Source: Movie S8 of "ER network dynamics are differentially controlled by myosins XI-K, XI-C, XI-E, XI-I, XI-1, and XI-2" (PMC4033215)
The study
The authors transiently express motor-less tail fragments of class XI myosins, intended as dominant-negative inhibitors, in tobacco leaf epidermal cells and examine the ER by confocal time-lapse imaging.

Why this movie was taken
It is the example for the myosin XI-1 tail (mRFP fusion, not displayed here). The ER is labelled with GFP-HDEL (green), in the outer cortex of a pavement cell 3 days after infiltration. Four panels show the same region: Original (green ER), Tubules, Cisternae and Punctae. Magenta is not a fluorescent marker: it marks computed elements of each class that persist for more than 23 s (cisternae larger and punctae smaller than 0.3 µm²). The magenta is on black in the first frame and over the green ER in the last. Recordings were 50 frames over 80 s (about 0.63 frames/s); no clock is printed, and some video frames repeat. Scale bar 10 µm.

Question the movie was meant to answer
When the XI-1 tail is expressed, how does the ER network behave over time, and which parts of it move or stay in place?

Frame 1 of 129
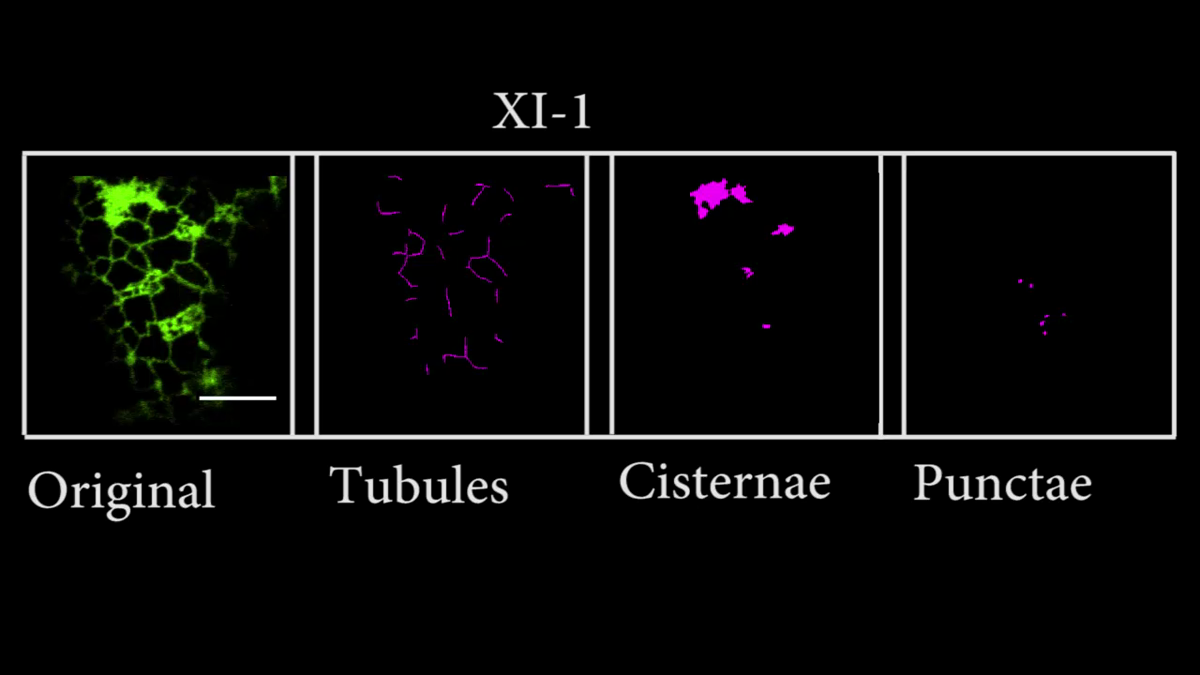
The cortical ER of this leaf pavement cell lies in the thin cytoplasm between the plasma membrane and the large vacuole, and GFP-HDEL, retained in its lumen, outlines it. Tubules meet mostly at three-way junctions to enclose polygons, and they are continuous with flatter cisternae. In plant cells generally, class XI myosins moving along actin drive much of the streaming, tubule growth and sliding, and conversion between tubules and sheets, while some points stay anchored, probably at ER–plasma membrane contact sites. The XI-1 tail lacks the motor; it is thought to occupy cargo sites or pair with native myosins, so the experiment asks how much remodelling survives without full motor activity.

At the outset the network is intact and connected: open polygons surround one large, dense cisterna and several smaller patches, some perforated like tightly packed mesh. A single frame cannot show movement, but the persistence maps already point to uneven stability. Much of the large cisterna lasts beyond 23 s, as do many short tubule segments scattered through the network, whereas only fragments of the perforated patches qualify. About six persistent punctae are mapped, four clustered together; these could be anchors, but also slow-moving junctions or small sheet remnants.

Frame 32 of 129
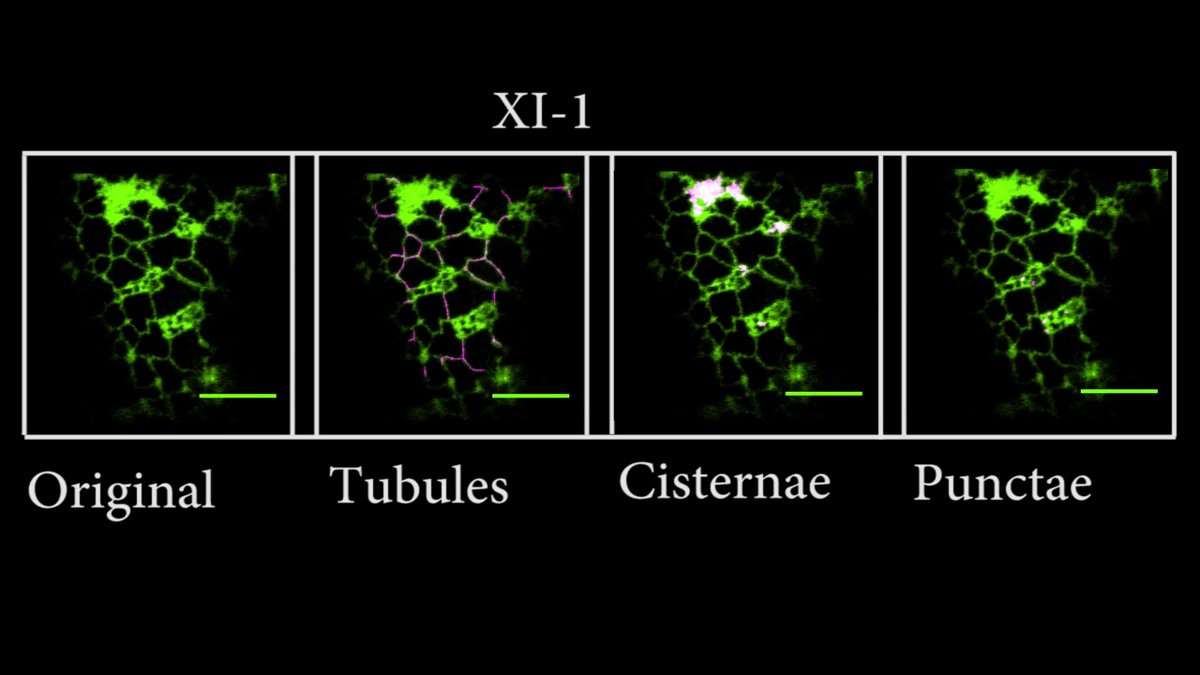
The ER is at the same instant as in the opening view, so this interval says nothing yet about how fast it moves: the large cisterna, perforated patches and every polygon match because the recording has been held on its first image. Any effect of the XI-1 tail on sliding or junction rearrangement has to be judged from here on, where each new image follows the last by about 1.6 s.

With the persistence maps now laid over the GFP-HDEL network, stability can be placed within it. Long-lived tubule segments lie along polygon sides, some joined across three-way junctions. The large cisterna has a persistent core, while parts of its margin are not marked, as expected if sheet edges remodel more readily. The punctae lie in or at the edge of the two perforated patches, not scattered through the open network. That favours mesh nodes or small sheet regions over isolated junctions, although ER–plasma membrane anchors beneath the patches remain possible.

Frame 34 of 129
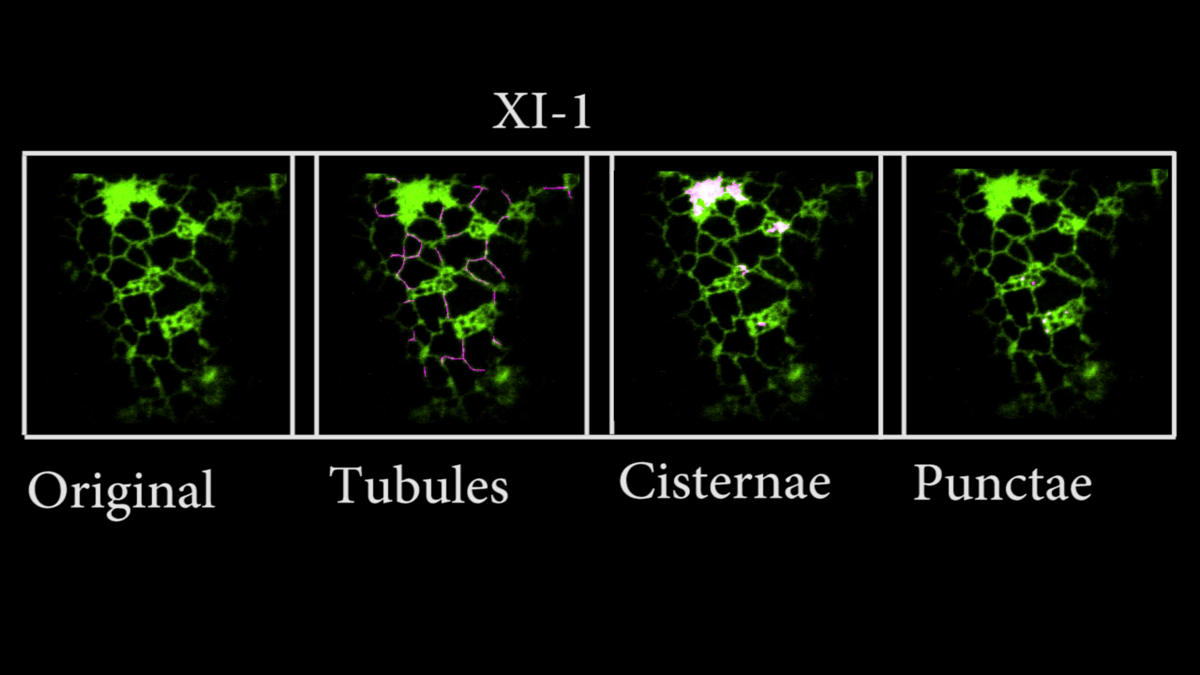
The network keeps its connectivity while its finer membranes shift: every clear polygon and three-way junction can be matched across this step, which is a single source image of about 1.6 s. The change is clearest in the central perforated patch, whose junction end becomes more compact as its pores narrow. On the elongated polygon beside it, the lower tubule looks straighter and forked near its junction, as two strands separate slightly around a tiny gap. The lower perforated patch keeps about the same share of open pores, although their shapes shift.

Such local adjustment could come from membrane tension, thermal motion or residual myosin–actin pulling, and some pore detail is near the resolution limit. The hazy GFP-HDEL patch at the lower edge becomes slightly brighter at its core, which ER entering the focal plane would explain as well as sheet growth. The mapped tubules and large cisterna core stay in place, though over so short a step that says little about myosin inhibition.

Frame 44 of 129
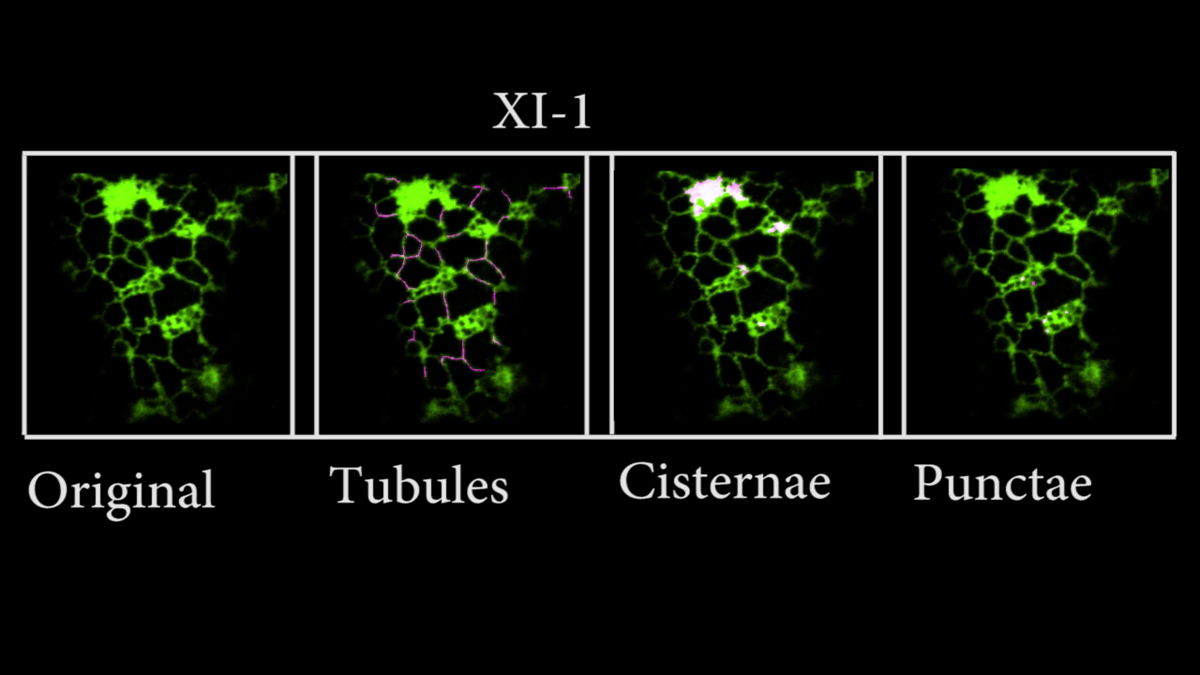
The cortical ER keeps adjusting its membranes within an almost unchanged framework. The clear polygons and three-way junctions can still be matched, and the large cisterna keeps its bulk. The clearest change is at the elongated polygon: the small fork at its inner junction closes into a compact bright node within about 5 s, so the two strands probably zippered together there. Between the two perforated patches, the kinked tubule at the inner end of the lower patch gains a second, closely parallel strand along the floor of the open polygon. The lower patch holds its outline; individual pores change shape without a lasting gain or loss of open area. A few small pores also become visible along the large cisterna's inner lower margin.

Zippering and sheet-edge curvature could reshape these sites without long-range transport, although residual myosin–actin pulling remains possible. The hazy patch at the lower edge dims slightly at its core, then brightens again as a broader area, favouring ER moving through the focal plane or reversible rearrangement. The persistence maps are fixed summaries, so their stillness is not extra evidence of anchoring.

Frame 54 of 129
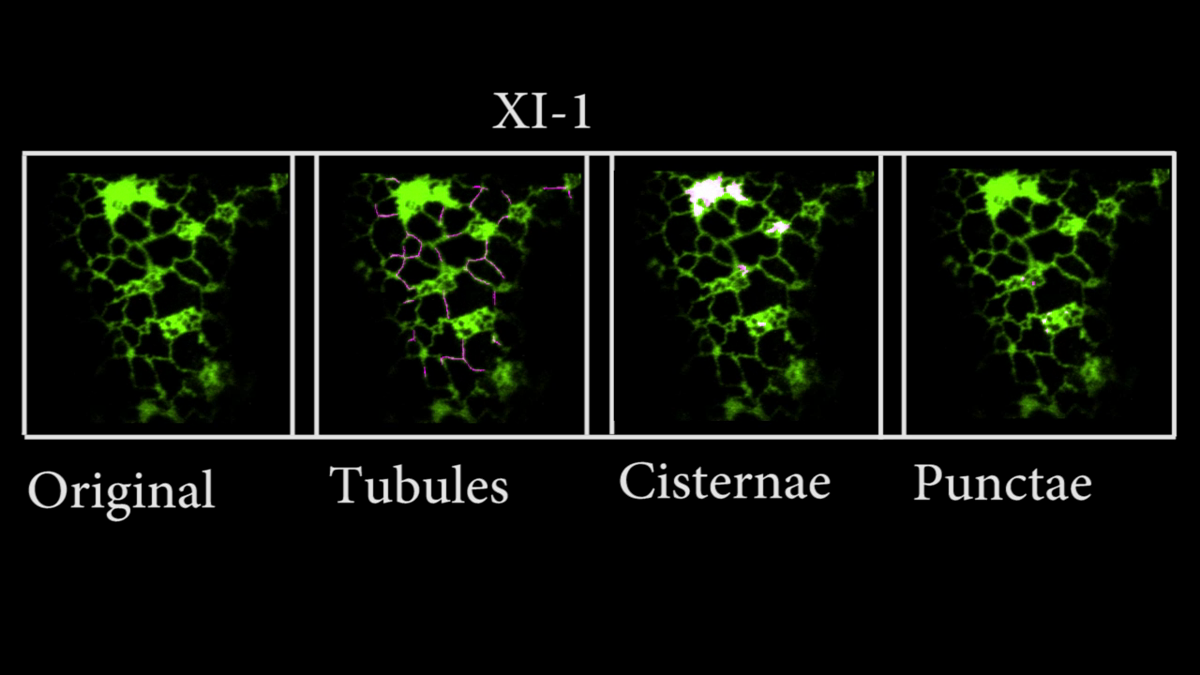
The ER is rearranging strands and pores locally between the two perforated patches, while the surrounding polygons stay connected. The outer end of the central patch's lower arm begins to split: the strand bordering the neighbouring small polygon peels away from the arm's lower edge, so its junction moves inward and a narrow fork opens. This looks like tubules unzippering, which tension along the attached strand could drive, with or without residual myosin–actin pulling. The doubled strand along the floor of the open polygon encloses a tiny triangular gap.

In the lower perforated patch, a pore in the middle fills while pores at the lower edge and outer end stay open or widen, so membrane is being exchanged between sheet and mesh within the patch, not simply added to it. Its outer, upper tip starts to draw back, though its tubule attachments hold. The large cisterna's lower margin shows more faint perforations; fine pores remain near the resolution limit. One mapped puncta in the central patch lies over little GFP-HDEL signal, a reminder that lasting over 23 s does not mean staying throughout the recording. No long-range tubule sliding or polygon loss is evident.

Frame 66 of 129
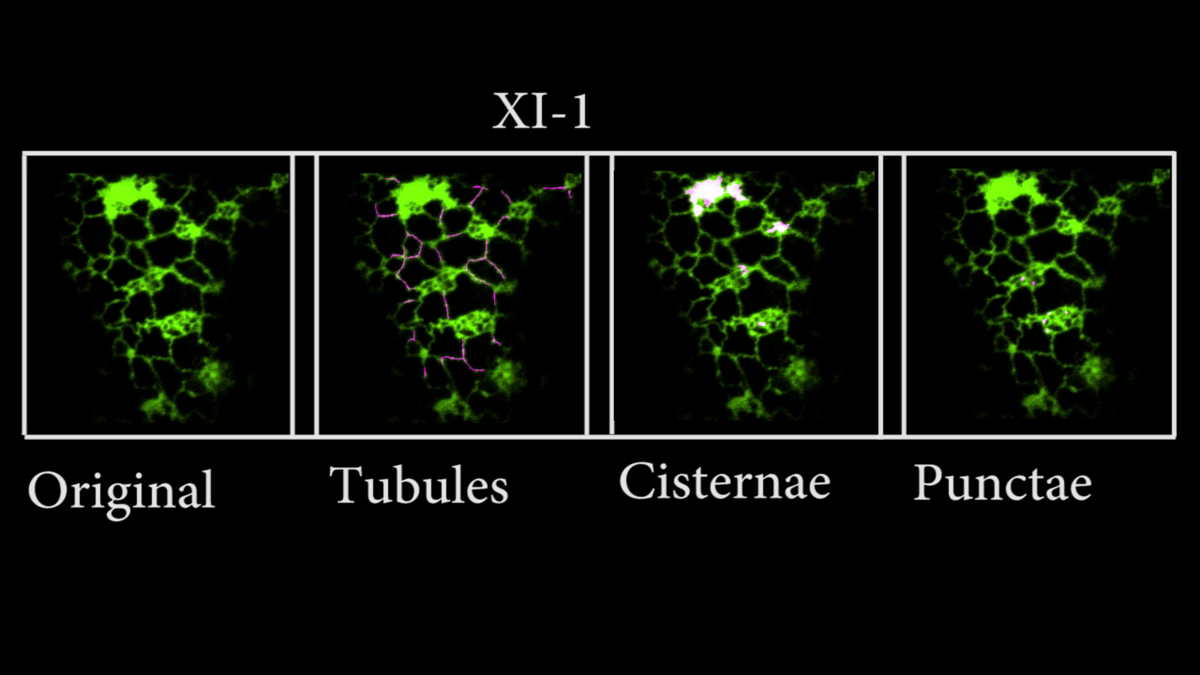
The ER is redistributing membrane around one junction while the surrounding network holds. At the central patch, the compact sheet at its junction end stretches out along the lower side of the elongated polygon, and the tubule there becomes a thicker, brighter GFP-HDEL band that lasts through the end of the interval. Because the change builds over several images, a local flow of membrane, or neighbouring strands zippering together, is more likely than flicker. Residual myosin–actin pulling or membrane tension could drive it. Much of this side is mapped as a persistent tubule, as is the opposite side, so a tubule can stay in place while the membrane along it swells.

The lower perforated patch tilts as its outer, upper edge draws back, while at its inner end the kinked tubule thickens into a short extension toward the neighbouring small polygon. Its pores change position, but their share of the patch stays about the same. At the central patch's lower arm, the fork opens further, and two separate strands now leave the shortened arm. Small perforations remain in the large cisterna's lower margin, though its core holds. Most polygons and connections remain recognisable, so remodelling is still local; without a control in view, it cannot be attributed to the XI-1 tail.

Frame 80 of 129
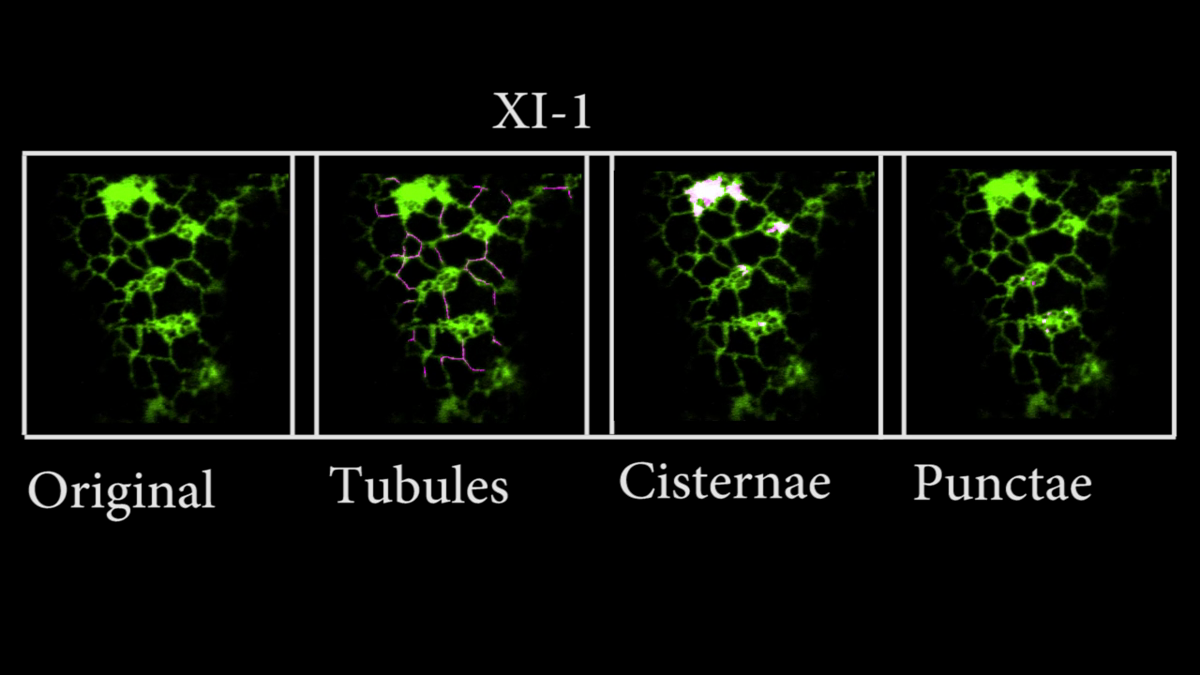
The ER now moves a whole patch of sheet, though most polygons around it hold. The lower patch first stays a broad mesh with a bright rim and a beaded extension at its inner end. Late in the interval the outer side of the patch draws back by about half a micrometre and its body begins to lengthen inward along the attached tubules. This goes beyond pore flicker: sheet membrane is probably being shifted along the network by tension or residual myosin–actin pulling. The tubule from the elongated polygon keeps its position; the patch's corner retreats from it, leaving only a short oblique strand between them. Beyond the inner end, the wall of the neighbouring small polygon straightens as its junction is drawn toward the extension, a slide of about a micrometre since the start.

The central patch briefly fills into a small sheet near its junction, then reopens into a mesh of small pores. The band beside it thins at the inner end, but a compact swelling remains farther along the same tubule, so part of the gathered membrane may have moved outward. The large cisterna keeps its bulk and most three-way junctions can be matched, so with the XI-1 tail expressed, the framework is steady but its sheet domains are not frozen.

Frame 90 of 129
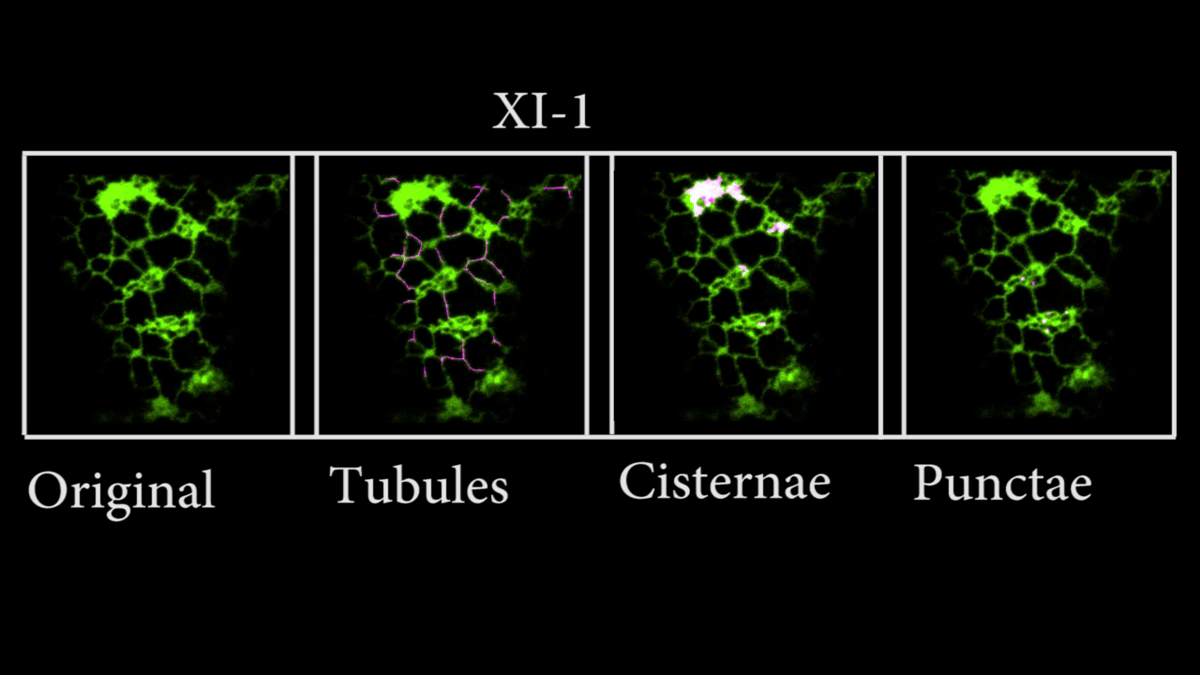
The ER keeps shifting sheet membrane inward in the lower patch, while the tubules around it hold their connections. The patch's inner end advances by about 0.7 µm in 16 s and its outline flattens further, with its outer edge nearly still, so it is being stretched along the network as a mesh and not simply displaced. Its earlier reshaping has therefore continued, not reversed. In the central patch, pores shift and the lower arm opens into a narrow loop, so the patch looks less like a sheet and more like a cluster of tiny polygons. Membrane tension and curvature, with any residual myosin–actin pulling, could drive these changes.

Along the elongated polygon's lower side, the swelling lengthens toward the outer end. As it has been present on this side since the earlier band formed, membrane gathered near the central patch may be passing outward along the tubule, although neighbouring strands approaching and separating would look similar. The small mesh outward of the smaller cisterna recovers clearer pores and the hazy lower patch brightens, but both lie near the field's edge, where a focus shift is at least as likely as remodelling. The large cisterna's core and most three-way junctions stay in place.

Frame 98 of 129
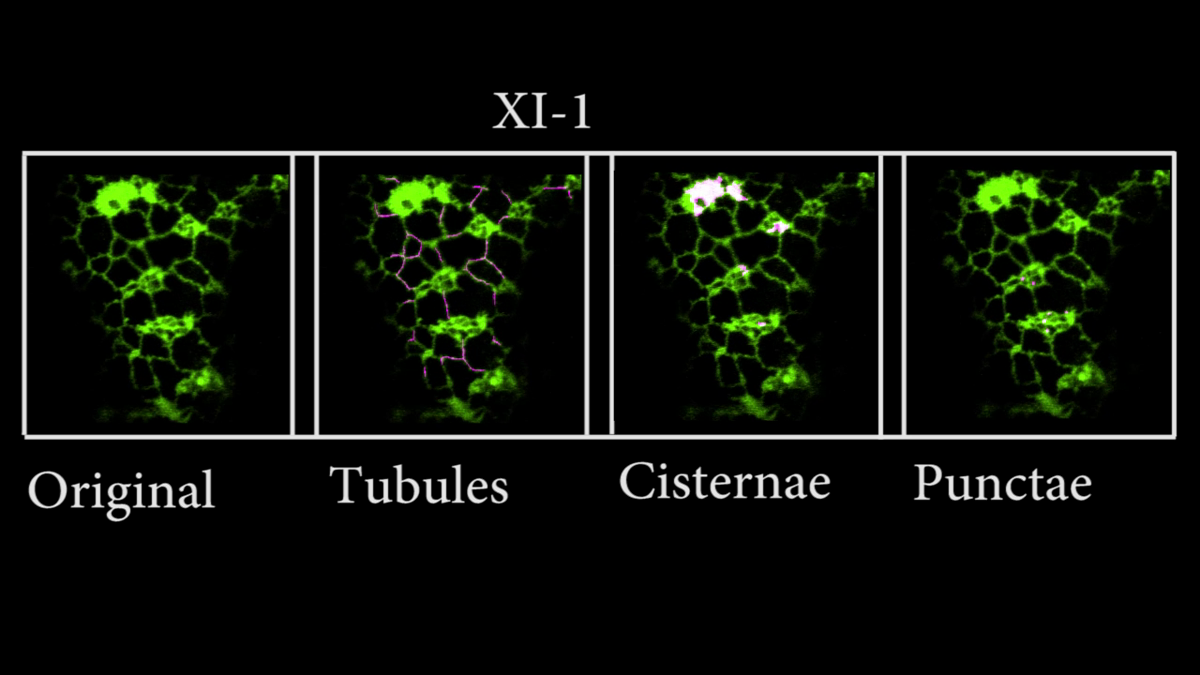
The ER keeps reshaping its sheets in place while the polygon framework holds. In the large cisterna, the faint perforations along the lower margin give way to one clearer pore, while the membrane beside it looks more continuous. Small pores may have merged, or some closed as one widened; curvature and tension at pore rims could drive either. The pore falls in a gap in the persistent-cisterna map. The sheet's lower tip also rounds off: it has withdrawn almost a micrometre since the recording began, leaving the tip of the mapped area uncovered, while the sheet bulges outside the map along its outer side. Even this stable sheet therefore has a mobile margin, and persistence over 23 s does not mean permanence.

The smaller cisterna nearby also becomes more compact as its pores narrow. The lower perforated patch keeps its elongated form and tubule attachments. In the central patch, the narrow loop in the lower arm is less distinct. The swelling on the elongated polygon thins along the side as signal gathers at the outer junction. At the bottom, the hazy ER spreads sideways, but this could be membrane entering the focal plane. No long-range tubule sliding is evident, though residual myosin activity cannot be excluded.

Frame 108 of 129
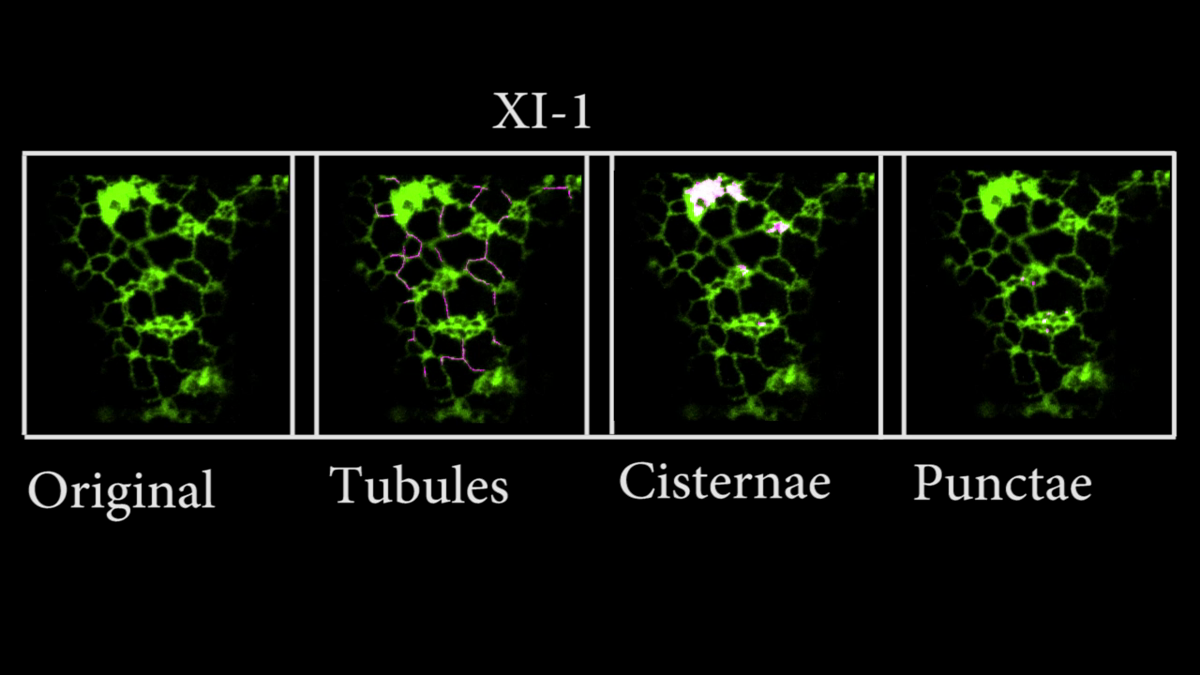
The ER now makes its fastest movements so far. The large cisterna extends a tapered lobe from its lower margin along an attached tubule, regaining in about 8 s the roughly one micrometre that it had slowly lost since the start. Sheet membrane is probably flowing back along that tubule. The lobe covers the uncovered tip of the persistent-cisterna map again and spreads a little outside it, while the core and its pore remain.

From the inner end of the lower perforated patch, a stub becomes a round-ended loop reaching more than 2 µm into the open polygon within one or two images, about a micrometre per second. The loop then swings to the neighbouring tubule and reaches the central patch's lower arm. It ends as a second strand lying close beside the old tubule, so a new link between the two patches has probably formed. Growth this fast resembles the fast end of actin–myosin-driven ER movement in other cells (PMC7094074), and residual motors could power it, though a dim loop drifting into focus is possible.

Pores reopen slightly in the smaller cisterna. The hazy ER at the bottom narrows again, favouring a focus shift. Most polygons remain, so inhibition, if present, leaves some fast local motility.

